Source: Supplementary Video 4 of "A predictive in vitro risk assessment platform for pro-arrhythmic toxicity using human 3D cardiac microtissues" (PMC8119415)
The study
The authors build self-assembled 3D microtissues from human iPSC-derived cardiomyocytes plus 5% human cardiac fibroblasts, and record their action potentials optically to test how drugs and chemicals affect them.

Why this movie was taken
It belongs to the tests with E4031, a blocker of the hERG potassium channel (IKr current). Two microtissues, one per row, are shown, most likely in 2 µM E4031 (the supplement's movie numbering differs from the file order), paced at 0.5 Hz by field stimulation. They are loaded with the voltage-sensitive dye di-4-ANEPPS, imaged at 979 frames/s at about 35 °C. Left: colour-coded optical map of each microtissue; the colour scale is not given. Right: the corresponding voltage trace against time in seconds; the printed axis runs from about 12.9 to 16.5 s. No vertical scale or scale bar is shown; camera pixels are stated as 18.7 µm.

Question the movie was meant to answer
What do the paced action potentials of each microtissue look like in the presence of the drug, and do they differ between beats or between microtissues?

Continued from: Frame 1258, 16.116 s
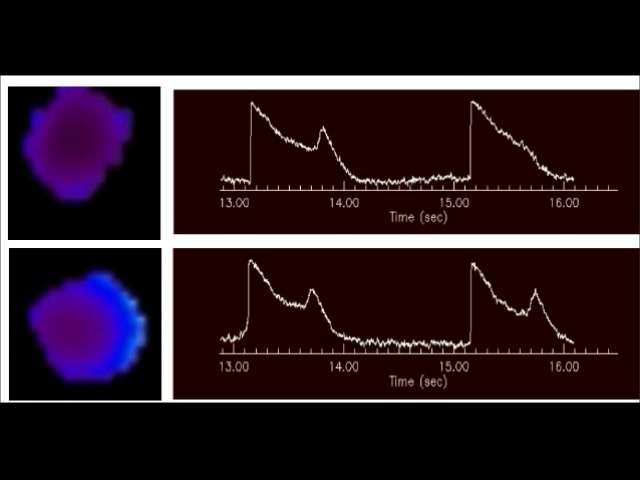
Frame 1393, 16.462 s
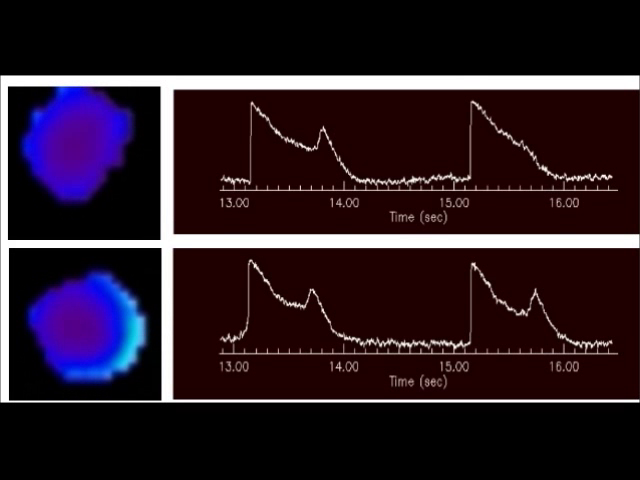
Both microtissues stay in diastole, with no further afterdepolarization or spontaneous beat in the trace so far. The remaining potassium currents, probably weak IK1 foremost, hold both membranes despite the presumed hERG block.

The upper tissue's core dims and recovers without moving its trace beyond noise. That trace rests slightly above its level after the first beat, close to late diastole before the second. A pacemaker-like drift should have been reset by repolarization, which again favours baseline drift for the creep I described at 15.049 s.

The lower tissue's high flank fades, returns and is bright again about 0.35 s after its trace reached rest. Late repolarization cannot explain this, so weak edge signal is the better reading.

Across the two beats, the lower tissue produced a clear afterdepolarization each time, the upper only once. Both probably sit near the balance between calcium-channel reactivation and reduced repolarizing current, the upper closer to its edge. The paper's vehicle recording shows much shorter action potentials with no afterdepolarization, which fits an effect of E4031, but it is a different tissue, so this movie alone cannot prove the cause.

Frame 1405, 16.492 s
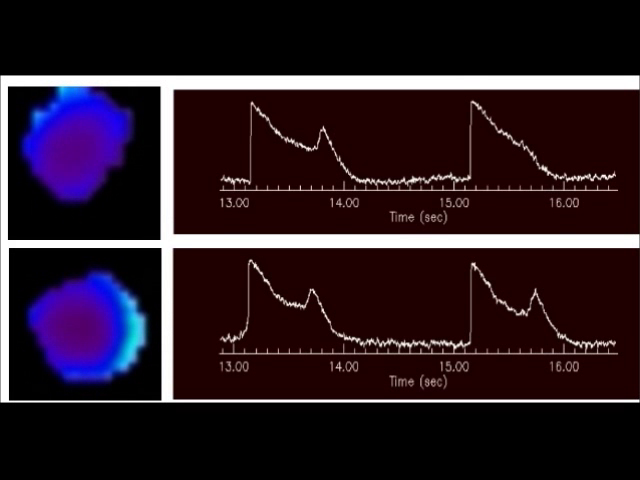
Both microtissues remain in diastole through these last 30 ms or so, and no new electrical event occurs. The added stretch of trace stays at the resting level in both rows, so outward potassium current is probably still balancing the small inward currents. The next paced beat would be due near 17.15 s, beyond this window.

The upper tissue's core dims slightly for about 20 ms and then recovers as one pole and the adjoining edge brighten within about 10 ms. Its trace ends slightly high, at the upper edge of its usual wobble. An ectopic focus at that edge could begin this way, but it should drive the coupled core clearly above its resting flicker, which it has not done, so weak edge signal or noise is likelier. The recording ends too soon to test this further.

The lower tissue's bright flank persists beside a low core while its base dims, again without spread, so it still gives no evidence of a local pacemaker site.

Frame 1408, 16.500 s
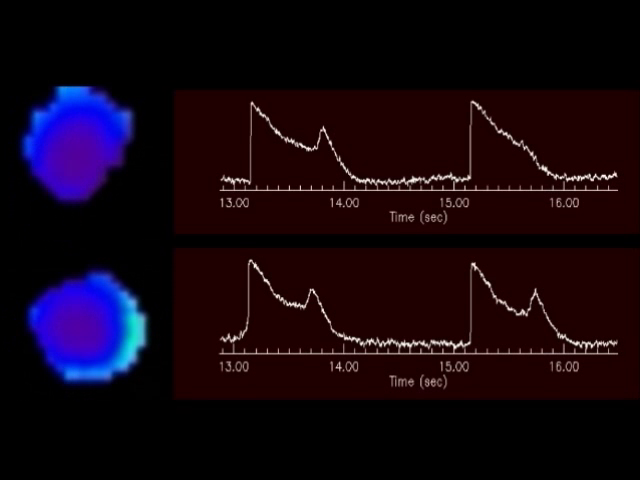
Both microtissues are still in diastole as the recording ends, and neither starts a new beat or afterdepolarization. Over these last few milliseconds the dye signal rises slightly through the core and much of the rim of both tissues. In the upper one this probably matches the brief high stretch of its trace, since the map trails the trace by a few tens of milliseconds, and the trace has already come back to its resting level within about 25 ms. A depolarization that was recruiting its neighbours would have kept climbing. The lower trace finishes within its resting noise. Chance noise, or the change in display on this last frame, is the likeliest cause of the shared rise.

The upper tissue's pole stays brighter than its core, and the lower tissue's flank remains the highest part of its rim. The upper core stands slightly above its earlier flicker, but with the trace already back it does not revive the idea of an ectopic focus. The remaining potassium currents are probably still holding both membranes near rest, and the response to the next stimulus, expected near 17.15 s, falls outside this movie.

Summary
Each microtissue is a ball of coupled iPSC-cardiomyocytes with some fibroblasts. Sodium current drives its upstroke, L-type calcium current sustains depolarization, and potassium currents restore rest; E4031 should remove IKr from that last step. The lower tissue ramped slowly from about 13.05 s and fired near 13.13 s, one flank ahead of its base; the upper jumped from a flat baseline near 13.15 s. Both repolarized steadily, then slowed or stalled at about 40% of amplitude. Each then fired one early afterdepolarization, peaking near 13.71 s (lower) and 13.81 s (upper), probably through calcium-channel reopening. Both were fully at rest by about 14.15 s and stayed quiescent. Both fired again near 15.15 s, very probably paced. The lower tissue repeated its afterdepolarization, peaking near 15.74 s and reaching rest near 16.1 s. The upper showed only a small shoulder and reached rest by about 15.94 s. Neither fired again before 16.5 s. Flickering rim signals at rest were mostly weak edge signal and noise, not waves.

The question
The movie answers this clearly for description, but only partly for the drug. Action potentials rise abruptly and decline without a flat plateau. They last about 0.82 to 0.90 s to 90% repolarization when they carry an early afterdepolarization and about 0.7 s in the one beat without. They differ between beats and tissues: the lower tissue shows an early afterdepolarization on both beats, the upper only on its first. The 14.090 s frame shows both first-beat afterdepolarizations, 15.640 s the second beats before they diverge, and 16.500 s all four action potentials. The lower first beat may not have been purely paced. The supplement describes a movie of two microtissues in 2 µM E4031 with prolonged action potentials and distinct early afterdepolarizations, which matches this one. In its vehicle movie, another tissue at the same rate reaches 90% repolarization in about 0.3-0.37 s on all four beats, with no afterdepolarization. That fits a drug effect, but two beats cannot give a frequency and no tissue is shown before and after the drug.

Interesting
1. The upper tissue's second beat passed its earlier stall level with only a brief shoulder, whereas the lower tissue stalled both times and took off about 0.52 s after each upstroke. Time spent in the calcium-reactivation range may decide the outcome. The difference is clear, the cause a guess. Longer recordings at several doses and rates, with calcium imaging and an L-type blocker, would test it.

2. A slow ramp preceded only the lower tissue's first beat, and that upstroke began on one flank, about 20 ms before the upper tissue fired. It could be pacemaker-like drift or current from a region already firing. I am confident of the ramp, less so of its origin, since the spatial lead rests on one frame. Recording stimulus markers, pausing pacing and blocking If or sodium-calcium exchange would help.

3. In both of the lower tissue's afterdepolarizations the base rose first and the opposite flank last, about 10-20 ms later on the first beat and 30-45 ms later on the second. It may be a preferred trigger site; in E4031-treated rabbit hearts, early afterdepolarizations arose from the border of the region with large secondary calcium rises (PMC4395163). Contraction repeats with each beat and could mimic this, so confidence is moderate. Ratiometric mapping with a contraction uncoupler over many beats would test it.

